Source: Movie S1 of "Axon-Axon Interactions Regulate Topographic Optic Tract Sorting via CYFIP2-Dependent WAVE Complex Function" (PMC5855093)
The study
The authors ask how axons of retinal ganglion cells become ordered by their origin in the retina before they reach the optic tectum, using zebrafish and Xenopus embryos and cultured Xenopus retina, and test the roles of the proteins CYFIP1 and CYFIP2.

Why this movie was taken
It is part of the basic description of growth cones meeting other retinal axons in the living brain, with no CYFIP manipulation. Xenopus laevis eyes were electroporated at stage 28 with membrane-targeted GFP (shown in white), which outlines the labelled axons and growth cones. About 24 h later the opposite optic tract was exposed in the anaesthetised embryo and imaged from the side by spinning disk confocal microscopy. Three panels side by side show separate examples, each with the authors' category printed below and its own clock (h:min:s.ms); the final clocks differ, at about 13, 30 and 38 min from left to right. Stacks were taken every 30 s with 1.5 µm z steps. Scale bars 10 µm.

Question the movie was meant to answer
What does a retinal growth cone do before, during and after it encounters another retinal axon in the optic tract?

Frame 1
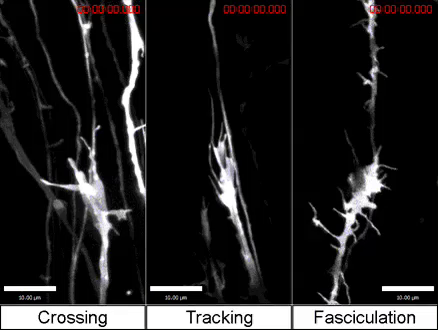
Retinal ganglion cells are wiring the eye to the brain here: their axons, having crossed at the chiasm, climb the opposite optic tract toward the tectum, each led by a growth cone. In growth cones generally, actin bundles push out filopodia that sample neighbouring surfaces, adhesion to what they touch is coupled to actin flow to pull the tip forward, and microtubules follow to build new shaft. Other retinal axons are part of that substrate, so the movie asks whether a growth cone passes over one, follows it or joins it, choices that could sort axons by retinal origin. Membrane GFP marks only the electroporated axons, so unlabelled neighbours are probably present but unseen.

All three growth cones are spread and exploring, with shafts trailing below and the tips apparently headed upward. In the crossing example, the growth cone extends a long side filopodium that reaches a dimmer, oblique axon, so sampling may precede arrival of its body. The tracking growth cone is slender, its filopodia pointing forward along a thin axon beside it; the two shafts converge toward the eye-side edge of the view. The fasciculation growth cone is broad and spiky and already overlaps another axon, which reappears dimly behind it and meets its shaft further toward the eye. These two encounters therefore probably began before the record. Overlap in the image suggests contact but cannot prove adhesion.

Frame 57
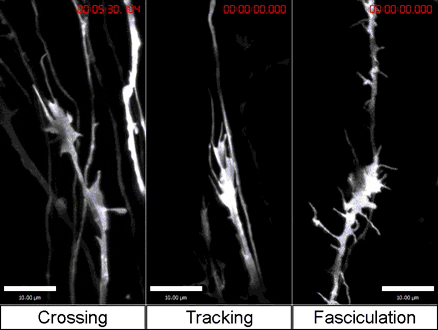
The crossing growth cone commits to one of its protrusions and passes over neighbouring axons without turning along them. A blunt forward process lengthens first, then widens into a spiky new growth cone. It advances roughly 12 µm in 5.5 min, a rapid burst, and leaves thin new shaft behind. Probably actin assembly and adhesion stabilise this process while microtubules and membrane flow in behind it.

The competing contacts are lost: the long side filopodium withdraws by about 3:30, and the forked processes along the near-vertical axon shorten to a stub. The new shaft now runs obliquely across that axon, with the growth cone beyond it. This corrects my suggestion that the side filopodium foreshadowed the body's arrival; it was a probe that was given up. Transient contact followed by release fits weak adhesion, although passing at a different depth could look similar.

The swelling left behind keeps short side processes. The tracking and fasciculation clocks remain at zero, so their stillness says nothing about behaviour.

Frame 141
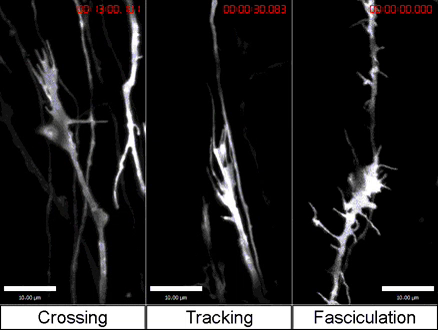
The crossing growth cone completes its passage: it keeps advancing beyond the axon it crossed and turns the earlier swelling into shaft. Its leading edge gains about 8 µm in 7.5 min, slower than the first burst, and narrows into a fan of forward filopodia. At the old swelling, the spike along the crossed axon is withdrawn first, then the blunt side process by about 11:00, leaving a small knob at the bend. Probably protrusive actin is lost there as microtubules bundle behind the tip.

Its new course brings it onto a second, thinner axon that curves into its path. From about 7:00 a filopodium overlaps this axon, by 8:00 it extends more than 10 µm close beside it, and the front of the body then lies partly over it and advances in nearly the same direction. Passing over one axon thus does not exclude running with another.

Sampling has not stopped. Near 12:30 a side process forms behind the fan, and within 30 s it is a thin filopodium overlapping the crossed axon. The record ends there, too soon to tell whether this contact redirects growth.

A neighbouring axon sprouts from its shaft after about 9:30, sending a process over 10 µm back toward the eye side; it could be a filopodium or young branch.

The tracking growth cone reshapes its spikes, but 30 s is too short to judge its path.

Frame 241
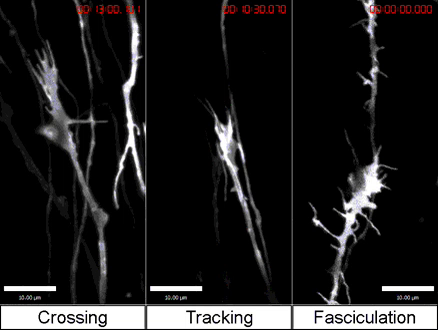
The tracking growth cone advances alongside its neighbour without crossing it or closing onto it. Its body gains roughly 4 µm in 10 min, slower than the crossing example, while the new shaft keeps a gap of about 2 µm from the neighbouring axon. Further toward the eye the two shafts still converge, so separation applies only to the newer stretch. Axon and growth cone shift sideways together, so that displacement is probably tissue drift, not steering.

The long, spiky growth cone gathers into a compact head by about 5:30 and leaves a thinner shaft with fewer side processes, probably as protrusive actin concentrates at the front and microtubules bundle behind. Contacts with the neighbour come and go but are frequent: short processes from the shaft bridge the gap around 2:00–3:30, 4:30–5:30, 7:30–8:30 and 9:00–10:00, each at a different place. From about 9:30 a process from the head also reaches the neighbour and appears to lie along it. Such short-lived, repeated contacts could guide growth without lasting adhesion, although both axons might simply follow a shared substrate or unlabelled axons.

By 10:30 the head has narrowed and some leading filopodia splay away from the neighbour, so the growth cone is still sampling other surfaces.

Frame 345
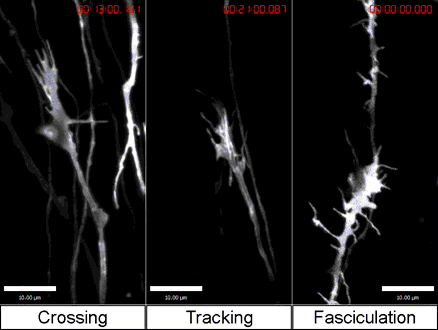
The tracking growth cone largely pauses and explores, gaining only about 1 µm in 10.5 min while staying beside its neighbour. Its most ambitious probe points away from that axon: a filopodium appears near 15:00, reaches about 12 µm by 17:00 and peaks near 15 µm at 18:30, then shortens steadily through 21:00 without the body following. Probably its tip found too little adhesion for actin flow to pull against or for microtubules to invade.

Toward the neighbour, a broad side lobe at the back of the head overlaps the axon in most views through 17:00, and thin processes from the shaft bridge the gap near 15:30–17:00 before disappearing. From about 18:00 a fine filopodium from the front of the head also meets the neighbour, while the side lobe sends a thin process over it. Contact at the head is thus sustained or renewed at more than one site, yet the shafts do not zip together here. This fits adhesion strong enough to keep the growth cone alongside but too weak to bundle the axons, although a shared unlabelled substrate remains possible.

By 21:00 the head is splayed again, with fine processes from its front and back still overlapping the neighbour.

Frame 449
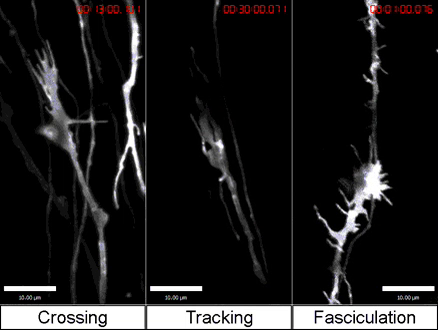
The tracking growth cone ends its 30 min record still beside its neighbour, having neither crossed nor bundled with it in the newer stretch, and remains stalled. Its body makes no clear forward gain, while both axons drift sideways together. Contact weakens: the processes from the head let go by about 23:00 and the last shaft spike toward the neighbour shrinks by 24:30, leaving an open gap beside the head. Because the growth cone is not advancing, this loss does not test whether the neighbour had been guiding it; a shared substrate or unlabelled axons remain possible guides.

Membrane goes into probes instead. Fine filopodia extend about 10 µm ahead, and after 24:30 a thin process grows from the back of the head toward the eye, reaching about 12 µm by 27:30 and then levelling off. With the body stationary, this is probably active protrusion and not a trailing retraction fibre.

The fasciculating growth cone starts differently: within 1 min its spikes concentrate where it overlaps the other axon.

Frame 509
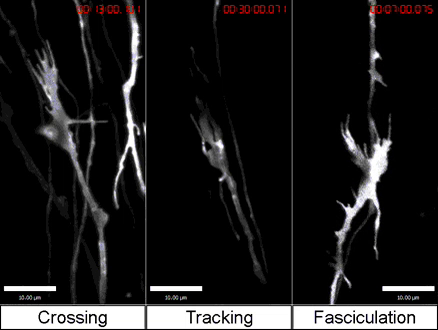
The fasciculating growth cone turns onto the axon it has met and begins to travel along it, instead of passing over. Between 1:00 and 7:00 its radial spikes give way to an elongated body lying over the partner axon, and its main front gains about 4 µm. Probably adhesion to that axon lets actin flow pull the growth cone along it, though the image cannot exclude a small depth gap.

The choice is not yet exclusive: by 7:00 the front is forked, with one arm beside the partner and the other splayed away. A rear process also grows toward the eye, reaching about 11 µm. Its tip itself moves backward, so this is active protrusion and not just membrane left behind, yet it diverges from the partner's visible path, perhaps following unlabelled axons.

Behind the head, the shaft loses its long side filopodium and smooths, consistent with consolidation. Shaft and partner bow apart just behind the growth cone but meet again roughly 13 µm further toward the eye, and that meeting point hardly moves in these 6 min. The two axons were therefore already close lower down, and no clear zippering of the open stretch has begun.

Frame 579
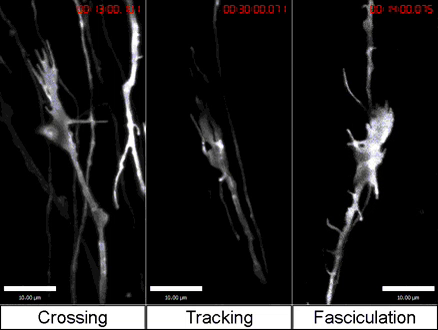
The fasciculating growth cone now favours its partner: it withdraws most of the competing arm, advances along the axon, and its shaft closes much of the gap behind. The arm that splayed away has shrunk to a short process, while the main lobe's front gains about 7 µm in 7 min (roughly 2 µm may be tissue drift). The rear process shortens from about 12 to 4–5 µm without drawing the body after it, so it acted as a probe.

Short processes from the shaft span the gap to the partner around 10:30, 12:30 and 14:00. Meanwhile the point where shaft and partner meet moves about 7 µm from the eye side toward the growth cone, so by 14:00 the lower stretch overlies the partner. This progressive closure resembles zippering, in which adhesion between shafts competes with tension that favours separation, as shown in cultured mouse olfactory axons (PMC5478281). Straightening of the shaft by the advancing tip could bring the two together in the image without adhesion.

A fine process about 8 µm long, formed near 11:00 and re-extended after a brief shortening, points away from the partner near the front, so sampling continues.

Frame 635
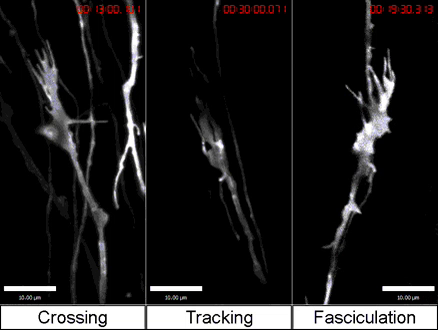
The fasciculating growth cone keeps advancing beside its partner, but in a start-stop rhythm. Its front gains little until about 16:30; by 17:30 it has thrown out a spray of filopodia, and one arm then thickens into a narrow leading lobe. The front gains roughly 6 µm overall, with filopodia reaching several micrometres further. Probably filopodia scout first, then adhesion holds one route while membrane and microtubules fill it.

This lobe runs slightly to the side of the partner, while finer processes reach back to overlap it at 17:30 and 19:30. Contact at the very front is therefore by filopodia, without full apposition. The fine process pointing away persists but is shorter, at about 5 µm.

The back of the head narrows toward shaft, and most side spikes below it disappear, consistent with consolidation. The closure behind it halts and partly reverses: just behind the head a gap of about 3 µm separates shaft and partner, and a slit of about 1 µm reopens along part of the stretch that had closed. Joining is therefore reversible, with a short spike bridging at the lower end of the main gap. The remnant of the rear process, which had pointed away, now lies over the partner beside that gap, so the partner is also contacted from behind the head.

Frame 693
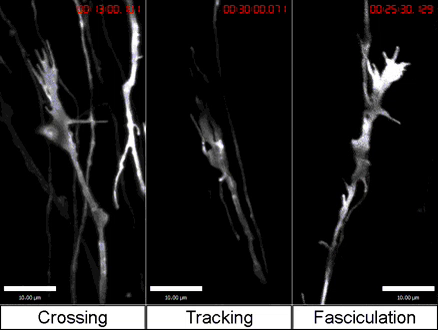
The fasciculating growth cone mostly consolidates, and its leading lobe bends away from the partner instead of closing onto it. The front gains about 4 µm over these 6 min, mostly by 20:30 as the lobe fills out. The broad membrane behind it then shrinks until, by 25:30, a narrow neck joins a compact, spiky lobe to the new shaft. Probably membrane and protrusive actin shift forward while microtubules fill the stretch behind.

The lobe now lies up to about 5 µm from the partner, so advance along an axon does not require the growth cone's main body to stay on it. Contact persists through finer processes: one reaches obliquely onto the partner throughout, and from 21:30 to 24:30 a thin process runs beside the partner well ahead of the lobe, starting near that contact and retreating by 25:30. It probably belongs to the growth cone, but could be the partner's own.

The older process pointing away from the partner is lost, while a new one of about 5 µm sprouts from the neck on the lobe's side. Behind the head, the reopened slit largely closes by 21:30, leaving a gap near the old head. There the rear process lies along the partner, extending and shortening, and a brief bridge from the shaft near 23:00 does not close the gap.

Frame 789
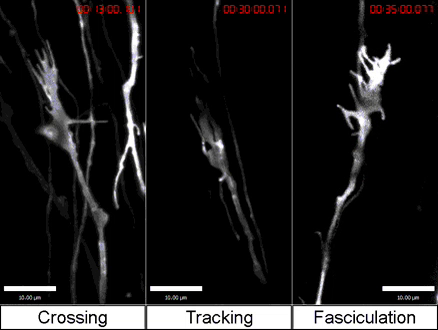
The fasciculating growth cone stops gaining ground but swings back toward its partner. Over 9.5 min its front makes almost no net advance, while the bent lobe shifts back and its separation from the partner falls from about 5 to 3 µm. Several forward filopodia now reach or overlap the partner where finer processes did before. Probably adhesion at those tips pulls the lobe inward, though loss of grip on the opposite side would do the same.

The neck refills: from about 28:30 it swells into a broad body behind the lobe, so its narrowing was not lasting consolidation. Membrane, and probably microtubules and organelles, are now engorging it. Further back, the old head thins and its stub shortens by 35:00, a clearer sign of consolidation. The rear process stretches along the partner to about 5–6 µm near 27:30, then withdraws by about 31:00, exposing the partner beside a gap of about 2 µm. The shafts meet about 4 µm nearer the growth cone than at 14:00, but that point hardly moves after 28:00, so joining stops short of the old head.

Probing continues: a process facing away from the partner reaches about 8 µm at 31:30, then retracts, and by 35:00 a forked one projects across the partner's far side.

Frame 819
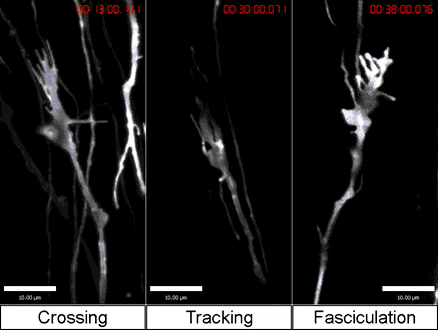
The fasciculating growth cone ends its record straddling its partner: it gains no ground but builds membrane on both sides of that axon. On the far side, the forked process closes into a loop by 35:30 and fills into a broad sheet by about 36:30. Probably branched actin assembly spreads a veil between filopodia, enlarging the possible contact area, though adhesion itself is not visible.

A thin process just ahead lengthens from about 5 to 10 µm within 30 s, then only slowly, and runs beside the partner. A further segment beyond its tip, appearing from 37:30, could be its continuation or another axon or process entering the imaged depth. On the opposite side, the old hooked spike disappears while a new filopodium reaches about 4 µm.

The leading spikes shorten slightly, and the gap just behind the old head remains. Fasciculation here thus means sustained association by the growth cone while the shaft closes onto the partner from the eye side, with reversals and without completing, unlike the clean passage of the crossing example or the tracking one, whose newer shaft stayed apart.

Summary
Retinal axons extend through growth cones that probe neighbouring axons, keep some protrusions and convert the membrane behind into shaft. Actin, adhesion and microtubules probably drive this, but only membrane is labelled.

The crossing growth cone gave up its long side filopodium by about 3:30, sent one process past its neighbours (roughly 12 µm in 5.5 min) and gained about 8 µm more by 13:00. It left one axon behind but came to lie partly over a second one heading its way.

The tracking growth cone gained about 4 µm by 10:30 alongside its neighbour, then nearly stalled until 30:00. Short bridges recurred and head contacts lasted longer, but all were lost by 24:30. The newer shaft stayed about 2 µm away, although the two shafts converge toward the eye.

The fasciculating growth cone gathered over its partner by 7:00, withdrew most of a competing arm by 14:00, and advanced in bursts, mostly before 20:30. Its leading lobe bent away and then swung back, and by 36:30 membrane spread on both sides of the partner. Behind it, the point where shaft and partner meet moved about 7 µm toward the growth cone between 7:00 and 14:00; the closure partly reopened, recovered and stopped short of the old head.

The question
Partly answered. During an encounter, a growth cone can pass over another axon (crossing, 0:00–13:00), advance beside it without bundling (tracking, 0:00–30:00), or turn onto it and stay associated (fasciculation, 0:00 against 7:00, 19:30 and 38:00). Afterwards, crossing leaves shaft lying across the axon, tracking leaves a gap, and fasciculation leaves a shaft joined from the eye side with a gap near the growth cone.

The period before contact is poorly covered, because each growth cone already overlaps or lies close to an axon at the start, and in tracking and fasciculation the shafts already meet further back. Depth gaps and unlabelled axons leave adhesion unproven. With one example per category and no retinal origins shown, frequencies and any sorting rule cannot be judged.

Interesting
1. The fasciculation partner loses most of its side spikes: several at 0:00, fewer at 7:00, almost none at 38:00. The partner may respond to contact, or simply mature. Low confidence, since the growth cone covers more of it with time, and drift and depth change what is imaged. Test by comparing spike turnover in contacted and uncontacted stretches, labelling the two axons differently.

2. The tracking and fasciculating growth cones each extend a process of about 11–12 µm back toward the eye (24:30–27:30; by 7:00). The fasciculating one shortens, then its remnant lies along the partner until about 31:00, so it may sample or hold axons behind; starting a branch is another possibility. The protrusion is fairly certain, its role is not. Test with actin and microtubule reporters and by labelling more axons.

3. The fasciculating shaft closes onto its partner from the eye side, then partly reopens. In cultured mouse olfactory axons, such zippering reflects adhesion competing with tension (PMC5478281). The movement is fairly certain, its cause is not, because straightening or depth could mimic it. Test by labelling the axons differently and altering tension or adhesion.

